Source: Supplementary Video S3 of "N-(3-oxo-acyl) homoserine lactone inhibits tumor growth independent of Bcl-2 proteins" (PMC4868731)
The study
The authors treat cultured human tumour cells and tumour-bearing mice with C12, a quorum-sensing molecule made by Pseudomonas aeruginosa, and test how cells respond and whether Bcl-2 family proteins and the enzyme PON2 play a part.

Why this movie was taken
It belongs to a set of four recordings of mitochondria in A549 human lung carcinoma cells, given either C12 or the vehicle DMSO. This one should be the C12 condition. Green is GFP targeted to the mitochondrial matrix, which marks mitochondrial position and shape; the membrane-potential dye TMRE was recorded in a separate movie. Single panel, confocal time series, 60x oil objective, room temperature. The printed clock runs from 00:00 to 15:10, read as min:s, so about 10 s per frame. No scale bar; the C12 concentration and the moment of addition are not stated for this movie.

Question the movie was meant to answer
Do the shape, connectivity and distribution of mitochondria change or stay the same during C12 treatment?

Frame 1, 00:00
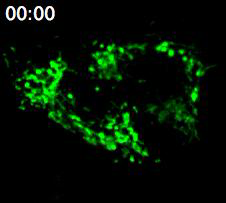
These A549 lung carcinoma cells carry GFP in the mitochondrial matrix, so the signal traces the organelles' shape and position. Mitochondria normally exist as a shifting network: mitofusins and OPA1 join them, Drp1 divides them, and motors carry them along microtubules. Matrix GFP does not read out membrane potential directly, and once imported and folded it generally stays in the matrix when the potential falls, unless the inner membrane breaks. It can therefore show whether C12 makes the network fragment, swell or collapse toward the nucleus, all known responses to loss of potential or calcium overload in other cells.

At this first time point the population is already mixed. Short rods and tubules, some apparently joined, crowd into a dense cluster and a band flanking a large mitochondria-poor region, probably a nucleus. A second such region is bordered by separate round bodies, while thin filaments persist in a dimmer patch beside it. The two groups probably belong to neighbouring cells: in the parallel TMRE recording of this field, mitochondria around the second nucleus hold more dye yet less GFP than the cluster and band, as expected if each cell expresses its own amount of GFP. The dim patch also loads TMRE strongly, so it probably holds less GFP rather than lying out of focus. The round bodies suggest some fragmentation or swelling, but C12 may already be present and tubules seen end-on also look round, so this frame cannot serve as an untreated baseline.

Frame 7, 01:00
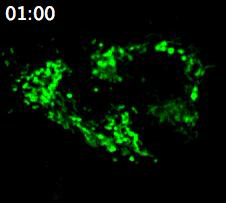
The mitochondria remain mobile but keep their overall arrangement over this first minute, with no wave of fragmentation, swelling or collapse toward the nuclei. Within the dense cluster, short rods and tubules shift against one another, and a thin projection toward the nucleus becomes shorter and less distinct. At the far end of the band, a mitochondrion gradually extends a fine tail outward, probably pulled by motors along a microtubule, though a tubule tilting into the focal plane would look the same.

The round bodies along the second nucleus barely move or change size, so they are a persistent population rather than products of division during this minute. They may be tethered or less mobile, but this does not show that they are damaged. In the dim patch, filaments at the outer edge fade while signal gathers nearby; retraction or movement out of focus could explain this. The organelles still hold bright, confined GFP, giving no sign of widespread matrix leakage.

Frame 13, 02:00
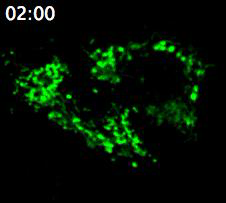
The mitochondria continue to rearrange locally, still without a coordinated collapse or a spread of round forms. At the far end of the band, the fine tail is lost: it breaks into faint pieces within about 20 s, and the parent mitochondrion is left with a blunt end. A mitochondrion that already lay beyond the tip carries a thin extension toward it at 01:30, and a separate speck then sits in the gap until 02:00. That order fits division of a stretched tubule, or a brief contact between the two that parts again, but a tubule dipping out of the focal plane would also look severed. A round mitochondrion beside the tip moves outward mainly in the first half minute, then nearly stops, as expected of intermittent motor-driven transport.

Behind the tip, clumped mitochondria become a more continuous strand, and the dense cluster opens into a clearer mesh. Sliding and realignment could produce both, so neither proves fusion. On the outer side of the second nucleus, thin tubules that enclosed a dark centre at 01:00 part by 02:00, while the round bodies nearby mostly keep their places and sizes. Filaments in the dim patch become harder to resolve, perhaps through crowding or focus, so fragmentation there cannot be judged.

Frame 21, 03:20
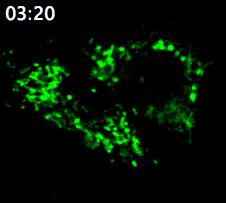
The mitochondria keep remodelling locally, and two connections seen earlier are lost while the overall distribution holds. A thin tubule bridges the dense cluster and the band until about 02:40, then dims and breaks up, leaving short pieces and a gap by 03:20. In the band's far arm, the strand that had looked continuous becomes a row of shorter bodies, with a gap above its tip. Drp1-driven division could produce both changes, but so could tubules pulling apart or tilting out of focus, and two local losses do not amount to network-wide fragmentation.

Within the dense cluster, the looped mesh shears into more parallel, slanted rods, so mitochondria there still slide and stay elongated. The round bodies along the second nucleus hardly change, and one keeps a thin filament beside it that swings outward. A fine straight filament now extends from the dim patch, showing that tubular mitochondria persist there even though weak GFP and crowding hide most of them.

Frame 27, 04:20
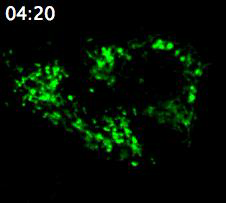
The mitochondria in the dense cluster look more broken up: rods and tubules that still formed slanted strands at 04:00 appear by 04:20 as shorter, beaded pieces with wider gaps. Drp1 division could separate tubules this quickly. However, GFP and, in the parallel recording, TMRE have both dimmed by more than a tenth across the field since about 03:00, so a small focal shift, which would also interrupt tubules, is at least as likely. Fragmentation would need to persist to be accepted. At the near end of the band, an elongated mitochondrion loses its pointed end and becomes a compact clump beside faint specks, consistent with retraction, division or tilting.

Beyond the band's far tip, a single small mitochondrion dims and resolves into two specks from about 04:00, a plausible division, while its brighter neighbour simply reorients. The round bodies along the second nucleus stay put without obvious swelling, and filaments remain in the dim patch, so any fragmentation is local. Mitochondria have not collapsed around the nuclei, and GFP remains confined to them.

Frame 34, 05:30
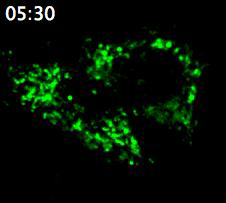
The mitochondria in the dense cluster have not continued to fragment: by 05:00 the short, beaded pieces of 04:20 again appear as thicker slanted rods and branching strands, and elongated forms remain at 05:30. Refusion could restore them, but the beading briefly sharpens again at 05:20, so small focal shifts probably explain much of it. This weakens the idea that fragmentation had begun.

On the cluster's nuclear side, a small mitochondrion stands clear by 04:40, stretches into a thin rod through 05:20, then appears compact within 10 s, consistent with extension and recoil, or with tilting. The two specks beyond the band's far tip appear as a single short rod by 05:30, so the division suggested earlier is doubtful; one mitochondrion may simply have turned.

The round bodies along the second nucleus hold their positions and sizes. The dim patch's thin outward filament becomes fainter and interrupted, through retraction, breakage or focus. Overall distribution is unchanged, with no perinuclear collapse or widespread swelling.

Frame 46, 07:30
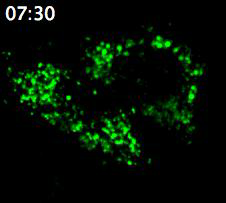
The mitochondria slow down and then shorten. From about 06:00 their local movements shrink in both labelled cells, to roughly half their earlier extent by 07:10, whereas mitochondria in the vehicle recording keep moving at these times. The strands of the dense cluster and band hold until about 06:30; by 07:10-07:30 short, beaded or round bodies largely replace them, some around small dark gaps in the band. Unlike the beading at 04:20, this change lasts through the interval, so focus alone is a weaker explanation. Beside the second nucleus, the thin rod linking the upper clumps gives way to a compact body and separate specks.

In the parallel TMRE recording, mitochondria of the cluster and band still hold most of their dye at 07:30, while those around the second nucleus begin to lose it from about 07:20. Full depolarisation therefore did not start the slowing or shortening, although a partial fall is possible. Calcium rise is one candidate: in neurons, calcium stops mitochondrial transport through Miro (PMC4211407). Falling ATP, division by Drp1 or light damage are others.

Some elongated pieces remain. Mitochondria do not collapse around the nuclei, and GFP remains confined to them, so widespread matrix rupture is unlikely.

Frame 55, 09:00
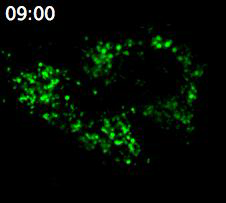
The mitochondria now lose their membrane potential while keeping their shortened state. In the parallel TMRE recording, dye leaves those of the group between the nuclei first, then the band mostly between 08:00 and 08:50, and the dense cluster more slowly; the dim patch keeps much of its dye. GFP stays in the organelles, so the loss is of potential rather than of matrix content. GFP itself dims by about a fifth, most around the second nucleus and least in the dense cluster. Focus or bleaching contributes, but acidification of a depolarised matrix could also dim GFP.

The long slanted strands do not return, and movement stays slow. In the dense cluster, the many small beads come to look like fewer, thicker clumps with wider gaps by 08:20–09:00, through aggregation, swelling or loss of the dimmer pieces; the clumps are too crowded to tell these from refusion. At the band's far tip, a solid strand opens from about 08:00 into a loop around a dark centre, still present at 09:00. Uncoupled mitochondria in other cells round into cups that look like rings, without fission (PMC5762872), but several short pieces around a vesicle would look alike.

Around the second nucleus, bodies along its outer side dim and blur while others stay sharp. The network has not collapsed toward either nucleus.

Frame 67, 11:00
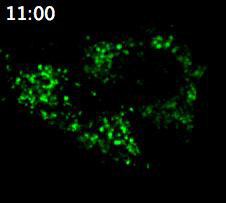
The mitochondria stay mostly short and rounded, and their movement stays at about half of its early level, so local rearrangement continues but slowly. The parallel TMRE recording shows little dye left in most of the two labelled cells by 11:00, apart from the dim patch, so this is the slow reshaping of largely depolarised mitochondria. On the nuclear side of the dense cluster, a rod and separate clumps draw into a curved chain around a dark centre by about 10:00, and this arc persists to 11:00. One mitochondrion may be curling, or several may be lining up around a vesicle or other unlabelled compartment; matrix GFP cannot separate these or prove refusion. The loop at the band's far tip becomes less open.

Within the band, compact bodies stand more clearly apart from about 10:00 and outline a rough circle. In the upper clump beside the second nucleus, one body stretches outward by 10:00 and is seen as two by 11:00, through division, tilting or a neighbour's arrival; the rest of the clump loosens around a small gap. Isolated mitochondria barely move. GFP stays confined and now dims little, and the mitochondria neither swell uniformly nor collapse around the nuclei, so shape changes more than distribution.

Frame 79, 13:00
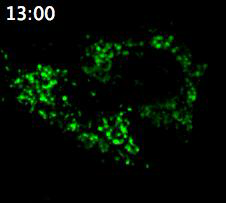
The shortened mitochondria keep regrouping slowly, and curved or ring-like arrangements become common; some are transient, others hold. In the dense cluster, the curved chain of 11:00 holds until about 11:40, then breaks open by 12:00, leaving a compact clump and a short slanted strand, which favours a temporary line-up of neighbours there. In the band, the circle of bodies already outlined at 11:00 keeps its shape around a dark centre throughout, and the loop at its far tip opens again. Mitochondria repositioning around unlabelled vesicles would fit, as would curling or cupping of depolarised mitochondria.

Elongated forms have not vanished: in the group between the two nuclei, thin curved filaments become clear from about 11:30–12:00 and persist, one of them C-shaped, either through remodelling or by entering the focal plane. The bodies around the second nucleus hold their positions but not their shapes. The upper clump now surrounds a small gap, and the bright pair farther along the nucleus has become a short chain of beads by 12:00. GFP remains confined, without uniform swelling or perinuclear collapse, so fragmentation is partial and slow local movement continues.

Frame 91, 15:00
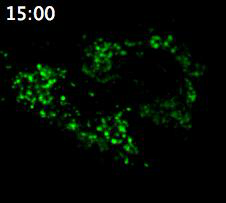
The mitochondria remain mostly short and rounded but keep remodelling slowly, so this is a partial loss of connectivity rather than a static end state. In the dense cluster, the short slanted strand persists while bodies below it open into a loop around a dark centre by about 14:00, still present at 15:00. The loop at the band's far tip becomes less distinct, but the circle of bodies in the band holds, and the upper clump beside the second nucleus opens further into a ring. Short-lived rings fit mitochondria regrouping around unlabelled compartments; lasting ones also fit the cupped shapes of depolarised mitochondria, since the parallel recording shows little TMRE left in most of both labelled cells.

At the lower edge of the group between the two nuclei, the fine curved filament becomes clearer by 14:40 and reaches further toward the second nucleus by 15:00. Extension along a microtubule or entry into focus would explain it.

Parts of the band and the dim patch fade, probably through bleaching or focus, with no visible diffuse cytosolic GFP to suggest matrix rupture. Shape has changed more than distribution in this field.

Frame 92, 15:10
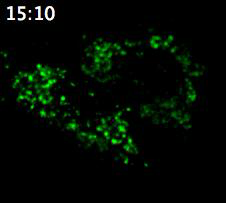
The mitochondria hold their fragmented arrangement through these last 10 s, with no late swelling, collapse or release of GFP into the cytosol. In the dense cluster, the short slanted strand and the loop below it both persist, as do the compact bodies of the band, so the rounded state is steady on this timescale.

The fine filament from the group between the two nuclei is already fainter and broken toward its tip, which weakens the earlier suggestion that it was extending along a microtubule and favours a tubule passing through the focal plane. An isolated mitochondrion beyond the dense cluster changes from a short rod to a compact spot, most simply by turning.

The recording therefore ends with partly reduced connectivity and a largely unchanged distribution; it cannot show whether the change is reversible or whether C12 caused it.

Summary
Mitochondria in A549 cells form a network that fusion joins, Drp1 divides and motors reposition; matrix GFP shows its shape, not its membrane potential. At 00:00, rods and tubules fill the dense cluster and band, while round bodies border the second nucleus, probably in a neighbouring cell. Until about 06:00, mitochondria slide, realign and lose local connections; brief beading at 04:20 reverses, and both GFP and the parallel TMRE signal dim and recover around it, so focus probably contributed. The response then runs in order. Between about 06:00 and 07:10, movement falls to roughly half in both labelled cells. By 07:30, short and round forms largely replace the slanted strands. The parallel TMRE recording of the same field shows potential lost from about 07:20 in the cell around the second nucleus and mainly from 08:00 in the other, with little left in most of both by 11:00. Afterwards, mitochondria slowly form arcs, loops and thin curved filaments, some lasting to 15:10. GFP dims but stays confined, so widespread matrix rupture is unlikely.

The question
Shape changes: tubules and slanted rods at 00:00 and 03:20 give way to short, beaded bodies by 07:30, with loops at 11:00 and 15:10. Connectivity appears to fall, although one focal plane cannot show whether touching mitochondria share a matrix, or whether pieces join above or below it. Distribution stays largely the same: the cluster, band and mitochondria around the second nucleus persist to 15:10 without perinuclear collapse. The vehicle recording helps to separate causes. Its cell also shows more, shorter pieces after about 08:30, when its focus shifts, so shortening alone may partly reflect light, temperature or focus. Its mitochondria keep moving and keep TMRE concentrated in them to the end, so slowing and depolarisation are what set the C12 cells apart, in one field each. Elsewhere, C12 fragmented mitochondria in fibroblasts within 1–3 h and lowered potential in fibroblasts and gut epithelial cells (PMC7261938). The time of C12 addition here is unknown.

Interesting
1. Mitochondria slow and shorten before most TMRE is lost. The order is fairly certain, though a small early fall in potential could be missed. A calcium rise acting through Miro, which stops mitochondrial transport in neurons (PMC4211407), or falling ATP could come first. Calcium and ATP sensors beside TMRE, with calcium-insensitive Miro, would test this.

2. The clump above the second nucleus opens into a ring by 15:10, with a gap already visible at 11:00, and a circle of bodies in the band lasts to the end. Uncoupled mitochondria elsewhere shorten into cupped spheroids that look like rings, even without Drp1 (PMC5762872), but here separate bodies may surround a vesicle. The rings are fairly certain, their cause is not. Drp1 knockout, outer-membrane and lysosome markers and super-resolution z-stacks would separate these.

3. Matrix GFP falls mainly between 07:00 and 09:00, about when TMRE is lost, and less afterwards. Steady bleaching would not give this step; focus might, and so would acidification of a depolarised matrix. Low to moderate confidence. A pH-insensitive matrix marker and volumetric imaging would test it.

